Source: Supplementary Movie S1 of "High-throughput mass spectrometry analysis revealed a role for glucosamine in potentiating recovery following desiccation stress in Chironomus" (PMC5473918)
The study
The authors dry larvae of the tropical aquatic midge Chironomus ramosus, put them back in water, and study the metabolites and enzymes involved in the response.

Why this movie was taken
It is a time-lapse of one larva taken through the basic procedure. The first 30 s of video show the undesiccated larva in water. It is then blotted on filter paper, given 10 µl of water, placed on dry tissue in a desiccator (3-5% relative humidity, about 23 °C), and later returned to water. Third instar larvae were used in the study. Single view, ordinary colour video from a Dino-Lite digital microscope, without fluorescent markers; the larva is the red-orange body in a round dish. No sugar feeding is mentioned for this larva. The printed clock runs from 00.00.00 to 02.30.32, probably hours.minutes.seconds, but its units are not stated and it may not run continuously. No scale bar is visible in the frames seen.

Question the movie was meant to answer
How do the appearance and movement of a larva compare before, during and after drying?

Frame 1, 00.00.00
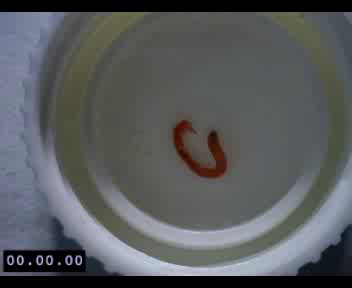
The system is a single aquatic midge larva, fully hydrated and in water, before any drying. Its thin cuticle encloses haemolymph that bathes the gut, fat body and muscles. In Chironomus generally, this fluid carries dissolved haemoglobin, which helps the larva live in oxygen-poor mud and most likely gives the whole body the strong natural colour seen here. Haemolymph under pressure also acts as a hydrostatic skeleton: body-wall muscles contracting on one side bend the larva, and alternating bends produce its whipping swim.

Drying attacks all of this together. Lost water should lower turgor and concentrate salts, proteins and metabolites, threatening membranes and enzymes and robbing the muscles of the fluid they work against. The experiment asks whether the larva's form and movement survive that loss and return in water; the movie cannot show the underlying chemistry, including the glucosamine named in the study's title.

For now the body is smoothly filled out and evenly pigmented along most of its length, curved into an open U without evident shrivelling, as expected of a turgid larva. The darker blunt tip is probably the head capsule. The curve could be a swimming bend or a resting posture; one frame cannot establish movement.

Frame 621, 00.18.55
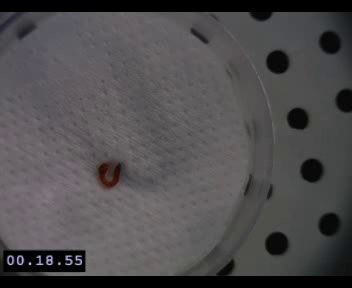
The larva moves actively while still in water, then enters the drying phase and begins losing water to very dry air. In water, its open U becomes a hooked J by 00.00.16 and a sharper V by 00.00.33, so body-wall muscles are bending it against full haemolymph pressure. The dark end bears a small projection, probably an anterior proleg, which supports calling it the head; the other end carries paired finger-like outgrowths, probably posterior prolegs or ventral tubules. The larva is then blotted and lies on tissue from about 00.01.38.

Aquatic midge larvae generally have a thin, permeable cuticle, so evaporation probably begins once the film from the added 10 µl wicks away or dries, concentrating the haemolymph.

On the tissue the larva holds an open C until 00.11.14, then closes into a tighter, upright U by 00.11.30 and stays there with only slight changes. So sudden a change favours muscle contraction, although a collapsing water film could also have pulled the ends together. Curling would reduce exposed surface, but a protective role is a guess.

In this U the silhouette stays about the same size until about 00.18, so shrivelling is not yet evident. Long stillness broken by one bend fits early slowing but does not establish immobility.

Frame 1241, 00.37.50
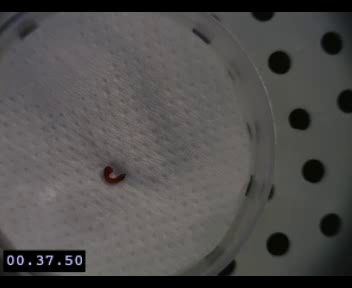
The larva bends repeatedly while drying, and it is now visibly losing volume. Its head end, still dark-tipped, curls inward by 00.23.18 and swings outward by 00.23.51; it folds in again by 00.25.13 and swings widely out between 00.25.29 and 00.25.46, opening the U. Two full reversals, each completed within about 16 clock seconds, need body-wall muscles working against remaining haemolymph pressure; a shrinking water film would not pull both ways twice. This weakens the earlier suggestion of early slowing.

After 00.25.46 the large swings stop, and only the head end still bobs slightly, last clearly at about 00.31.31. The body then draws in gradually in a nearly constant hooked posture: its silhouette loses roughly 30% between about 00.26 and 00.37. Because the view is steady, this probably reflects real shrinkage, though contraction or tilt could contribute. The body also darkens, most strongly toward the tip, while the tissue around it keeps its brightness, as expected if water loss concentrates haemoglobin and packs the tissues. Falling fluid volume leaves the muscles less to push against, which fits movement shrinking from whole swings to small head bends and then to slow drawing-in, but immobility is not yet established.

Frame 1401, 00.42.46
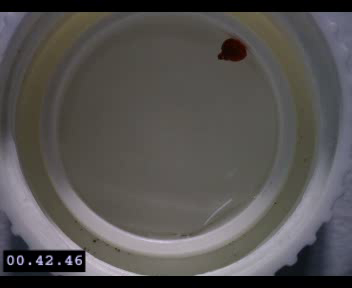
The larva seems to have stopped moving before it is returned to water. From 00.37.50 to 00.40.18 it holds the same hooked posture with no clear further shrinkage, unlike the earlier swings. Its muscles have probably lost the fluid volume they need to bend the body, and concentrated ions may also impair nerve and muscle. Stillness alone cannot separate dormancy from death.

After the transfer, the larva lies in the dish as a compact, folded body, with a small knob that is probably one body end. A pipette is beside it at 00.41.57, so rehydration has probably just begun. By 00.42.46 the body lies near the wall and its outline is rounder. Water flow or surface tension could carry and turn a limp body, so this is not evidence of swimming.

Concentrated haemolymph should now draw water osmotically through the thin cuticle, but the larva has not visibly uncurled. The new magnification and lighting prevent judging swelling or colour recovery.

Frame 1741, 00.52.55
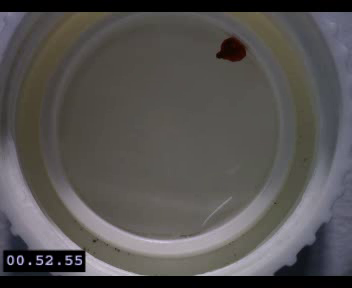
The larva is probably taking up water, but it has not regained visible movement. Over about ten clock minutes it stays folded in the same place beside the wall, with no swimming bends or uncurling. Its silhouette grows slowly and steadily, by only about 3%, while the small knob, probably a body end, projects a little farther, tilts slightly and joins the body through a broader taper instead of a narrow neck.

That slow, one-way change fits haemolymph volume starting to refill the body and ease the fold, and needs no muscle contraction. Softening cuticle or a slight roll could give a similar shape, though a roll would not readily make the outline grow steadily.

Muscles probably need both fluid to push against and restored ion gradients before they can bend the body, so a lag after rewetting is plausible. Survival remains undecided, because swelling alone is not a sign of life: in the sleeping chironomid Polypedilum vanderplanki, dead larvae swell at first much as living ones do, for about 50 minutes (PMC8904844).

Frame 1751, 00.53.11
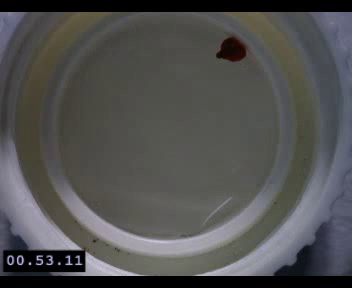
The larva shows no visible change over these 16 clock seconds: it stays folded beside the wall, with the same outline, pigmentation and projecting knob. A swimming bend in a midge larva normally takes well under a second, so sustained swimming or wriggling would probably have shifted the body even in this short interval. A brief twitch that returned to the same pose could still be missed between two frames.

The pause fits water entering too slowly to alter body shape within seconds, as expected if osmotic uptake through the cuticle takes minutes. It neither supports nor weakens the idea that refilling haemolymph was easing the fold, and it does not show whether the muscles and nerves are recovering or dead.

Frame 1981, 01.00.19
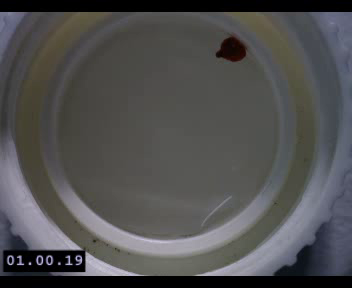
The larva remains motionless for another seven clock minutes or so, folded in the same spot beside the wall, with no swimming bend or lasting change of posture. The projecting knob now holds its length and angle, so the earlier easing of the fold has paused. The silhouette nevertheless keeps growing, by about another 2%, which is slow but continues the same one-way trend.

This supports slow refilling of the haemolymph, since water can enter and rehydrate tissues without unfolding the body, and a folded larva seen from above hides part of any gain in volume. Dilution of the haemoglobin cannot be seen. In the sleeping chironomid Polypedilum vanderplanki, a fully dried larva needs about two and a half hours of rehydration on average to reach full activity (PMC8904844), so this lag does not rule out recovery. Nor does the slow swelling show that the larva is alive, because a dead body can take up water too.

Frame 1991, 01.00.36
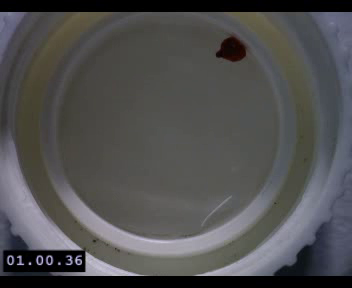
[clock 01.00.36] The larva does not visibly change over these 17 clock seconds: it stays folded beside the wall, with the same outline, pigmentation and projecting knob. The body-wall muscles have therefore produced no bend that lasted or shifted the body, although a twitch that returned to the same pose could fall between the two frames.

So short an interval adds little about water uptake, since osmotic refilling through the cuticle would probably take minutes to alter body shape. Muscle and nerve function, if it is returning, is not yet visible, and the frames still cannot separate a slowly recovering larva from a dead one.

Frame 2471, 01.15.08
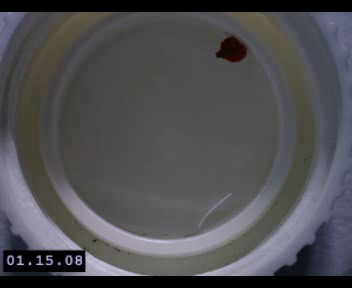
The larva is probably starting to move: from 01.06.21, about 25 minutes after it was returned to water, its projecting knob makes small back-and-forth shifts. The knob lifts at 01.06.21 and is back by 01.06.37, lifts again at 01.08.16, dips by 01.09.54, and pulls in and down at 01.14.34 before returning by 01.14.51. The folded body stays beside the wall, and the dish and view stay still. During the preceding ten minutes the knob had been almost perfectly steady.

Steady osmotic swelling would not readily make one body end go to and fro, so the likeliest cause is weak, intermittent contraction of body-wall muscles at that end. This would mean that some nerve and muscle membranes have recovered their ion gradients and that some ATP is available, though none of that is visible directly. Small currents in the water are a weaker explanation.

The outline also keeps growing, by about 4-5% over these fourteen minutes, which fits slow refilling of the haemolymph that those muscles push against. The larva still shows no bend of the whole body, and the movements are small, so revival is probable but not yet certain.

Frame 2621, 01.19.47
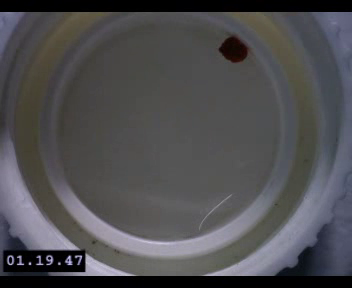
The larva moves its projecting end farther than before, while the rest of the body stays folded beside the wall. The knob swings to one side by 01.17.19, dips farthest at about 01.17.51, and swings back by 01.18.57. By 01.19.47 it has almost disappeared into a compact, rounder outline, leaving only a short point.

The outward and return swing, made while the dish holds still, fits body-wall muscles at that end contracting and relaxing, and strengthens the reading of the earlier small shifts as signs of life. Contraction requires working muscle membranes, ATP and some internal fluid to push against, so slow refilling has probably restored enough volume for local movement.

The drawing-in at 01.19.47 happens within 16 clock seconds, which also fits contraction better than osmotic swelling. However, the dish shifts very slightly in view at that same step, so a nudge could have rolled the body and hidden the knob, and this one event is weaker evidence than the swing before it. The larva still makes no bend along its whole length.

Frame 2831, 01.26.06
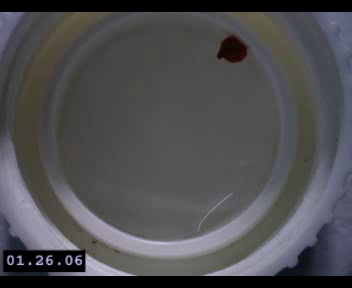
The larva is very probably alive, moving one end again and again: the end that had drawn in at 01.19.47 is back out by 01.20.03, and further movements follow. Between 01.20.53 and 01.21.09 it swings sharply to a new angle and shortens, then settles as a small knob. At 01.23.20 it draws almost completely into the outline, re-emerges by 01.23.37 and swings back toward its former angle by 01.24.10. By 01.26.06 it is a distinct, narrow-necked projection, while the rest of the folded body barely shifts.

Drawing in and then pushing out is what a hydrostatic skeleton would do if body-wall muscles shortened one end and then relaxed, letting haemolymph pressure extend it. A second retraction and return with the dish still makes a limp body rolling after a nudge an unlikely explanation, and osmotic swelling alone would not reverse the shape. Some muscle and nerve function has therefore probably survived drying. The movements come as brief jerks separated by still periods, and most of the body does not bend, so control may be limited to a few segments, or the rest may still lack the fluid volume to open the fold.

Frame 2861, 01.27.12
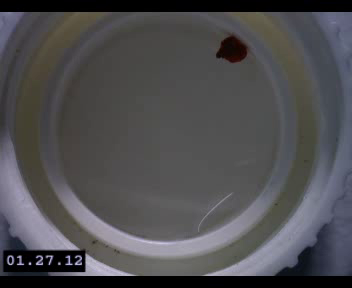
The larva shows only a small further movement of its projecting end, while the rest of the folded body stays still beside the wall. Between about 01.26.22 and 01.26.55 the knob edges outward and tilts slightly, and its narrow neck merges into a broader taper that persists at 01.27.12. The opposite side of the body holds its outline, so the whole animal has not clearly rolled or drifted.

A local shift like this fits body-wall muscles at one end relaxing after a contraction, with haemolymph pressed back into it. It does not reverse here, so by itself it could also be slow unfolding as water enters, and it adds little to the stronger evidence from the earlier reversals. The larva still makes no whole-body bend. Its muscles are probably not yet coordinated along the body, or are too weak or short of internal fluid to open the fold.

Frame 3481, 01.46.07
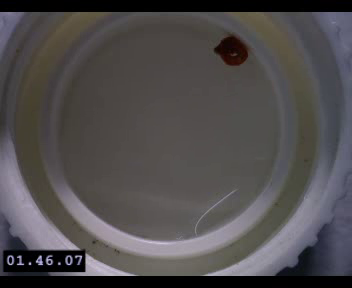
The larva is almost certainly alive: its projecting end repeatedly jerks in and out, and the tight fold then opens in one quick step. The end lifts at 01.28.33, draws in to a blunt point at 01.30.13 and is out again by 01.30.29. It tucks against the body at 01.36.47 and almost vanishes at 01.38.09, re-emerging each time within about 16-30 clock seconds. Between 01.43.38 and 01.43.54 the body becomes a rounded ring around a small pale gap and the end swings to a new angle; both changes then persist to 01.46.07.

Such brief, reversing movements with the body still beside the wall show body-wall muscles working against haemolymph pressure, and the sudden opening is too fast for osmotic swelling alone. Swelling has probably made it possible: the outline grows by about 20% over these nineteen minutes, several times faster than in the first half hour after rewetting, although loosening of the fold adds to that figure. In Polypedilum vanderplanki, living larvae likewise begin to swell faster than dead ones after about 50 minutes in water (PMC8904844).

The pigment looks lighter, as expected if haemoglobin is being diluted, although a thinner overlap of tissue would also lighten it. Coordinated swimming has not returned.

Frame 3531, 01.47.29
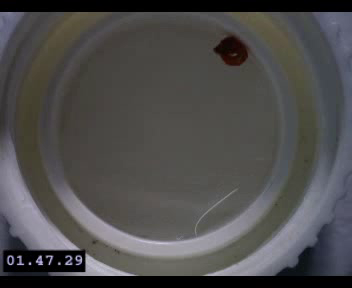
The larva holds its newly opened ring for the next 82 clock seconds, with no swimming bend and no return to the tight fold. The small central gap persists and the body stays beside the wall, so the opening was a lasting change of posture rather than a brief twitch. The base of the projecting end may be slightly broader by 01.47.29, but this is too close to the image noise to count as a contraction.

A stable, partly open ring fits haemolymph that has regained some volume and now props the body open, with muscles resting or only weakly active between movements. A limp larva that had settled into this shape would look the same, so this pause adds nothing to the case for revival, which still rests on the earlier reversals. The pigment darkens briefly only because the whole scene dims, so it says nothing new about haemoglobin.

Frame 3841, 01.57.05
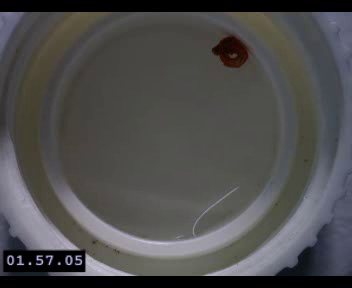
The larva keeps swelling and loosening its ring beside the wall, and the end that projects from it separates more clearly from the rest of the body. The outline grows steadily by about 10% over nearly ten clock minutes, and the central gap more than doubles, from a narrow slit to a rounder opening. The projecting end lengthens in small steps, at about 01.48.50, 01.52.41 and after 01.56, and by 01.57.05 it is a dark-tipped knob on a narrower neck, possibly the head capsule.

Slow, one-way growth spread over the whole interval fits continued osmotic refilling of the haemolymph, which raises turgor and holds the ring open. The small steps of the projecting end may be weak contractions or relaxations of body-wall muscles added to that growth. None of them reverses, and the jerks in and out seen earlier are absent, so this stretch looks more like a rest with refilling than like active bending. The pigment also lightens gradually, which suits dilution of haemoglobin but also suits thinner overlap of tissue as the ring widens. The larva still shows no whole-body bend or swimming.

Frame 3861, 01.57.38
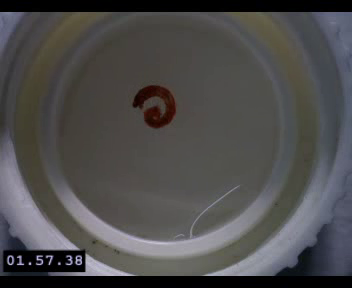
The larva is now almost certainly alive: it leaves the wall where it had stayed since soon after rewetting and then opens its coil. Within 16 clock seconds, by 01.57.21, it is in the middle of the dish, still coiled as a closed ring but with its dark-tipped end stretched well out. By 01.57.38 the body has become a broad, open spiral, with that end bent over and the other still tightly curled. The outstretched end is the one that had projected as a knob, and a small bump behind its dark tip could be the anterior prolegs, which supports calling it the head.

The two steps are not equally informative. The jump from the wall leaves the ring much as it was and coincides with a brief change in lighting over the whole dish, so someone may have been near and a nudge or current cannot be excluded, although the dish does not shift and the loose fibre moves only slightly. The uncoiling, by contrast, needs muscles shortening against refilled haemolymph, and probably nerve signals that coordinate several segments.

The tight curl at the presumed tail suggests that recovery is uneven along the body, or simply marks one phase of a bend. Rhythmic swimming strokes cannot be resolved between these frames.

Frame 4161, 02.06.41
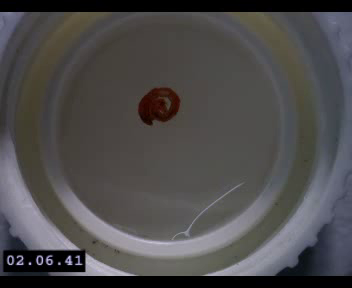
The larva is now clearly alive, bending repeatedly through most of its body. At 01.57.54 its front half is stretched out almost straight; by 01.58.10 it has closed into a coil, which it holds for two clock minutes. It uncoils again at 02.00.22, closes by 02.01.11, and changes between ring and spiral through 02.02.49. After another short hold it opens widely at 02.03.55 and 02.04.12, then recoils by 02.05.01. These reversals, with the dark-tipped head pointing in different directions, need body-wall muscles contracting and relaxing against refilled haemolymph; drift or a nudge would not keep reshaping the animal.

Each burst also carries the larva a short way, less than half a body length, and it then comes to rest near its starting place. From 02.05.01 to 02.06.41 it lies coiled and almost unchanged, so activity comes in bouts with rests.

The presumed tail stays curled inward in most views, which could mean that hind muscles or their nerve supply lag. At 02.03.55, however, the curled tail is blurred while the head stays sharp, which suggests it is moving fast, so the curl may be a normal resting or stress posture instead. Sustained swimming, which would probably carry the larva around the dish, is not evident.

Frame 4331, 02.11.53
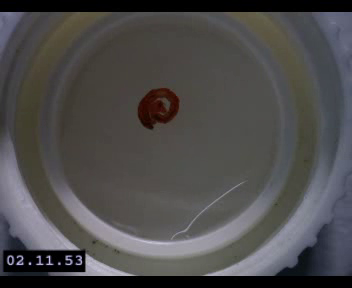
The larva is resting in its coil, and only its dark-tipped end changes, creeping slowly outward. Over about five clock minutes the ring keeps its place and central gap, while the presumed head end slides a little farther past the overlapping body in small steps that all run the same way, and the outline grows by about 5%. This supports the earlier idea that activity comes in bouts separated by pauses, since bends as large as those before 02.05.01 would probably have left the body in a different pose.

So slow a movement suggests body-wall muscles gradually relaxing while haemolymph pressure extends that end, rather than a quick active stroke. Continued water uptake would explain the growing outline and could add to the creep. The loose fibre also shifts slightly and its small loop flattens, so gentle water movement may contribute. The presumed tail stays curled inside. The pause may reflect fatigue, with limited ATP after drying, but normal rest would look the same.

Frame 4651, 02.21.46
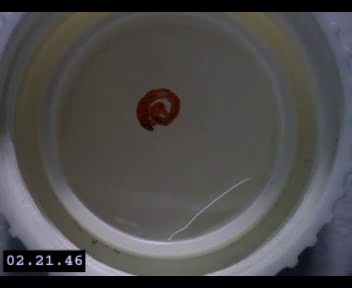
The larva stays at rest in its coil for about ten more clock minutes, making no visible bend, while the coil very slowly loosens. The ring keeps its place and posture but its outline grows by about another 6%, and the gap between the outer body and the inward-curled presumed tail opens into a longer crescent. The dark-tipped end moves outward only slightly.

Small, one-way changes spread over many minutes fit continued osmotic refilling of the haemolymph, which would raise turgor and ease the curl, or body-wall muscles gradually losing tone. Active bending would probably be faster and would reverse. The loose fibre also straightens slowly, so gentle water movement may contribute, though the steady dish makes a change of view unlikely.

With no large bend seen since about 02.05.01, this looks more like a prolonged lull than a brief rest between bouts. Fatigue or incomplete recovery is possible, and this stretch alone does not show that the muscles are still working.

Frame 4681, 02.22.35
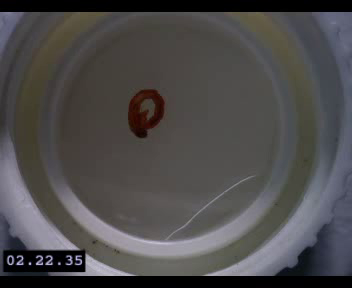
The larva is bending strongly again, which ends the lull and shows that its muscles had kept working. Within 16 clock seconds the coil is rearranged into a ring with a wide gap, and a blunt end, probably the tail, now lies over the outer edge. The posture then nearly holds until 02.22.19, while the dark-tipped presumed head pokes out. By 02.22.35 the ring is a taller oval with the head pointing another way and the other end back inside the gap.

Such fast, reversing changes need body-wall muscles contracting against haemolymph pressure. The fibre moves only slightly, so water flow is an unlikely cause. The earlier slow loosening now looks more like rest than failing muscle.

If the blunt end is the tail, its move out of the inner curl weakens the idea that hind muscles lag, although overlap makes the ends hard to trace. The larva shifts only a short way and stays looped, so sustained swimming is still not evident.

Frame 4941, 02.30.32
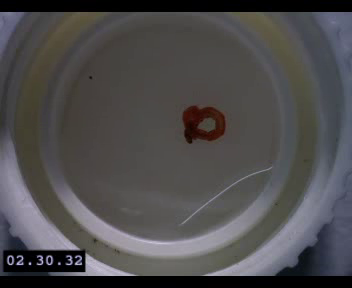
The larva now bends through nearly its whole length and travels again, so it ends the movie with nerves, muscles and hydrostatic skeleton working together. It opens from a ring into a C by 02.23.57, holds that pose, recoils by 02.26.25 and pauses again. By 02.29.10 it opens into its widest arc since rewetting, then closes into a ring well across the dish by 02.30.32. The fibre shifts only slightly, so active wriggling explains this displacement better than drift.

At 02.29.10 the presumed tail is blurred while the rest stays sharp, which suggests a fast local stroke, and its tight curl has eased to a hook. The earlier idea of failing hind muscles therefore looks weak, although stiffness there remains possible. A small bump behind the dark tip, probably the anterior prolegs, supports calling that end the head.

The evenly filled body suggests restored haemolymph pressure. Sustained swimming and long-term survival are not shown, nor is any role for glucosamine.

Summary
A Chironomus larva moves by contracting body-wall muscles against pressurised haemolymph, so drying removes both its water and the fluid its muscles push against. In water it bends from a U to a V within 33 clock seconds. On dry tissue it swings in and out until 00.25.46 and makes small head bends until about 00.31, then shrinks, darkens and is still from 00.37.50 to 00.40.18. It is back in the dish by 00.41.24, a compact, dark, folded body.

For about 25 minutes it does not visibly move, but its outline grows slowly, as expected if water is entering. From 01.06.21 one end makes small reversing movements, and from 01.17 to 01.38 it repeatedly swings, draws in and re-emerges. The fold opens abruptly at 01.43.54. By 01.57.38 the larva has left the wall and uncoiled, and repeated bends until 02.05.01 leave no doubt that it is alive. After a long lull, strong bending resumes by 02.22.01 and continues to 02.30.32. Restored turgor, ion gradients and ATP supply probably all contribute, but none was measured.

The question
The movie answers it for one larva. For appearance, the larva goes from full and open (00.00.00), to shrunken and dark late in drying (about 00.37), to folded after rewetting, and then to a filled-out, lighter body (02.30.32). Its outline grows by more than half between 00.43 and 01.57 while it stays in one place, although loosening of the fold adds to this. In the final open arc its length, width and colour are close to those before drying, judged roughly because the view is similar but not identical.

For movement, the larva bends freely before drying, keeps bending for about half an hour of drying, and then stops. Small local movement returns about 25 minutes after rewetting, and whole-body bending after about 75 minutes. The larva therefore revives, but sustained swimming is not seen. With one larva, no undried control over the same hours and an uncertain clock, the movie cannot show typical recovery time, long-term survival or mechanism.

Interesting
1. Movement returns at one projecting end, almost certainly the head, about 50 minutes before the whole body bends, and the presumed tail stays curled longer. Anterior nerves and muscles may recover first, or the folded body may lack the fluid to open. I am fairly sure of the sequence, but unsure of the cause. Close-up video with muscle recordings along the body could test it.

2. After revival, activity comes in bouts: the larva holds one pose for two to three minutes at a time, and makes no large bend between about 02.05.01 and 02.21.46. This could reflect limited ATP or normal rest. I am sure of the lull and unsure of its cause. Continuous video of dried and undried larvae, with ATP assays at matched times, would help.

3. The pigment, judged against the background, darkens during drying and lightens steadily after revival until it is close to its value before drying, while the outline of the coiled larva also grows. Haemoglobin may be concentrated and then diluted, making colour a possible gauge of hydration. My confidence is moderate, because folding overlaps tissue and the background differs between drying and water. Calibrated absorbance alongside body mass and haemolymph osmolality could test it.

